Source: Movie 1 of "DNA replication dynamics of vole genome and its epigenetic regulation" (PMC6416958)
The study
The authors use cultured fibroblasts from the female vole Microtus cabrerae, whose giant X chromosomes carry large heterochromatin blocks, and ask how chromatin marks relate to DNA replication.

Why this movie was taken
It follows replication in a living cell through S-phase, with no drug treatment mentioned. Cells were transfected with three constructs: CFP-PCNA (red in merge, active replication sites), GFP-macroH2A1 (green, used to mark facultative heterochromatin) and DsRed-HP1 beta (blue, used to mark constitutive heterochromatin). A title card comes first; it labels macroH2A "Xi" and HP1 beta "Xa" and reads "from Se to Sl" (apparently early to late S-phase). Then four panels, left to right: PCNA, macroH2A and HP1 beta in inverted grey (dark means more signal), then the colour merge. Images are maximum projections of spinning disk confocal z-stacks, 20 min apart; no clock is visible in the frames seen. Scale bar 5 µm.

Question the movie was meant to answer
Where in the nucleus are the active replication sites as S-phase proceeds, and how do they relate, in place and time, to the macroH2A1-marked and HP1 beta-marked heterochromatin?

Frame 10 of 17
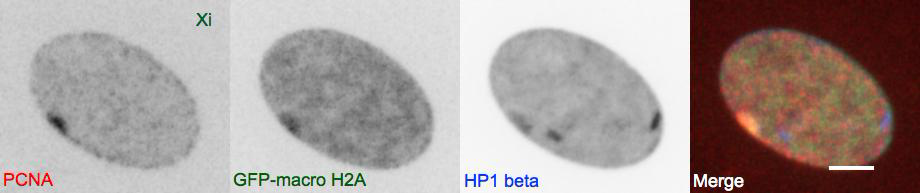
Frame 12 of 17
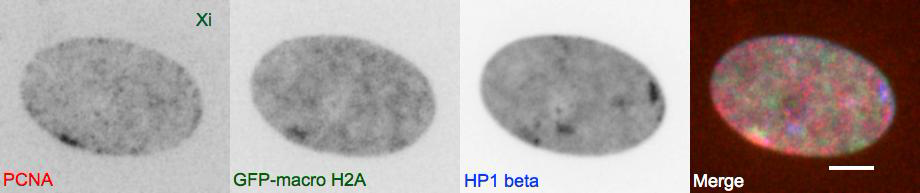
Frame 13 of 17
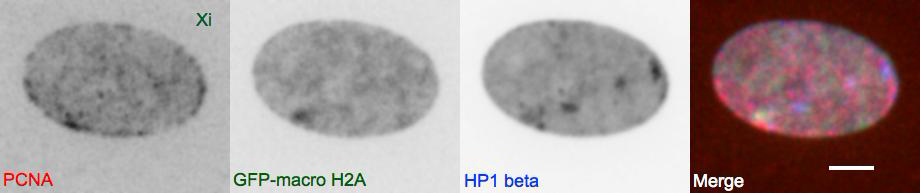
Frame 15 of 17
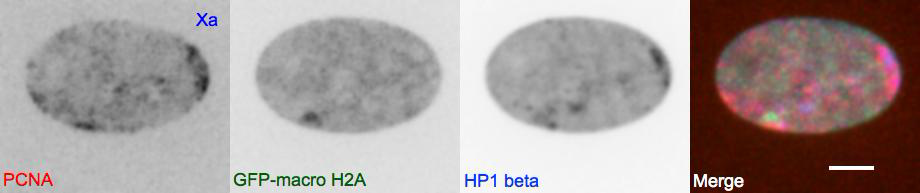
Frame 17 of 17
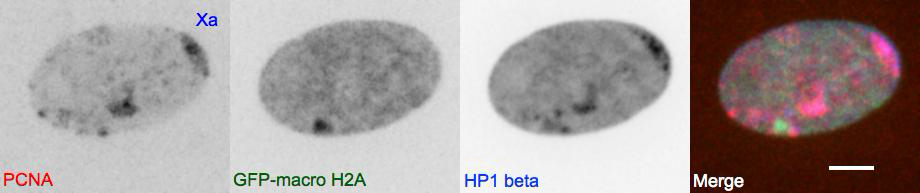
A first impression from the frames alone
An HP1 beta-poor strand beside Xa is copied before the HP1 beta-dense core. Seen: PCNA foci appear on the rim at one end of the block in frame 12, strengthen in frame 13, and form an arc longer than the HP1 beta block in frames 14-15, when the HP1 beta core is still paler in PCNA. The core fills in frame 16, and in frame 17 the strand thins while the core stays dense. Known: replisomes assemble around mouse chromocenters before appearing inside them. Inference: replication may cross from flanking X chromatin into the block, or may need the core to open first. The long strand favours progression along a chromosome over simple closing-in from all sides.

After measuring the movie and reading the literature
DNA copying starts beside, then fills, heterochromatin block
In one of two heterochromatin blocks followed in a single vole nucleus, the copying machinery gathered on a strip beside the block, and at its other end, before filling the dense centre about 30 minutes later.

What cannot be tested comes first: with no X probe, no z-stacks and no second movie, we cannot know that the strip is part of the X, or why it is copied first. The order was seen at 1 of 2 HP1 beta blocks in one cell; the second block showed no edge lead at 20-min sampling.

The vole X carries a huge heterochromatin block that is copied last. The paper asks when; this movie also shows the order of PCNA arrival around one block.

I removed a 0.3 um offset between panels and measured PCNA along the nuclear rim. In frame 13 a strip 2-4 um from the HP1 beta peak reads 0.41, the core 0.01. In frame 14 the strip is 1.12, the opposite end 0.70, the core 0.35; in frame 15, 1.45, 1.17 and 0.73. The core catches up in frame 16 and dominates in 17 (1.82 against 0.70). The core lags by about 30 min, and the sign in frames 13-15 and 17 survives every shift tried. The first reader was right about the order, but frame 12 is noise, frame 13 is about 2 SD, and both ends precede the core.

The strip gains HP1 beta as PCNA arrives. The HP1-marked area grows 1.4 to 1.9-fold depending on threshold; the apparent one-step doubling in length is partly two peaks merging. HP1 peak density had already dropped at frames 11-12, before PCNA came, and the nucleus turns, so I do not claim that copying causes opening. Bleed-through is unlikely, since strong PCNA on the other X leaves HP1 there within its earlier range. MacroH2A is low on the strip, arguing against the other X.

The best reading is that the strip is the less dense edge of the same X domain (about 60%). An unrelated lamina domain remains possible (25%), since other rim patches are active. Progression along the chromosome is not shown: neighbouring domains firing at different times would look the same.

I found no account of order inside the block in the paper. Fig. 2b skips to a late frame with the core filled, Fig. 2a incidentally has earlier EdU flanking a block, and Figs 4 and 5 give durations. The same laboratory described edge-before-core copying in mouse chromocentres. What is left is one asymmetric example in a vole chromosome: a new case of a known kind.

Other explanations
1. Strand is lamina-bound late chromatin of another chromosome abutting the block: about 25%. For: rim patches elsewhere reach 0.7-1.1 PCNA excess in several of frames 12-17 (some near Xi). Against: strand is stronger (1.12-1.45), continuous with the block and becomes HP1 beta-positive.
2. Strand belongs to the macroH2A X*: below 5%. MacroH2A there is 0.83-0.85 of nuclear median. H3K27me3 was not imaged; in Fig. 2a H3K27me3/EdU chromatin flanks an H3K9me3 block.
3. Channel offset or overlay by nuclear turning as sole cause: about 10%. Shift test and strand length argue against it; turning may still inflate the HP1 growth.
4. PCNA bleed-through into HP1: not supported; Xi PCNA of 1.42-1.59 (frames 10-12) leaves HP1 there at 0.29-0.42, within its earlier 0.13-0.57.
5. PCNA merely excluded from dense chromatin: does not explain core PCNA of 1.66-1.82 at similar HP1 density, unless local opening comes first.

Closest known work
Nearest: PMC6949026 (opened; same laboratory, 2019): live mouse chromocentres; PCNA around, then inside, then at the surface; negative PCNA-chromatin correlation; decompaction and about 1.5-fold volume rise; order of satellites read as directional spread. Same: edge before core. Left as new: one vole X block, HP1 beta marker, one side ahead, HP1 beta gained along the strand.
PMC2851568 (opened): consecutively active foci are genetic neighbours, next-in-line; human cells.
PMC4829661 (opened): domino firing model; simulation.
PMC11514477 (opened): synchronous mouse Xi replication; no edge-first order in passages read.
PMC5793180 (opened): extent of the M. cabrerae block; no replication.
PMC516634 (HP1 and CAF-1 during heterochromatin duplication): could not be opened, so prior report there is unchecked.

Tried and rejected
Misregistration, bleed-through, macroH2A identity and display brightness were tested and do not explain the order. Frame 12 onset rejected as noise. Purely one-sided entry rejected. Strand or ring at the second block: not found (radial; sectors). HP1 growth at the second block: area above 1.3 was 1.4-2.6 um2 in frames 2-16 and 3.8 in frame 17, when PCNA filled it; suggestive but one frame, and block tracking before frame 13 is unsure. A firm doubling of the HP1 area was dropped as threshold-dependent. Searches found no report of edge-first copying of a vole sex-chromosome block.

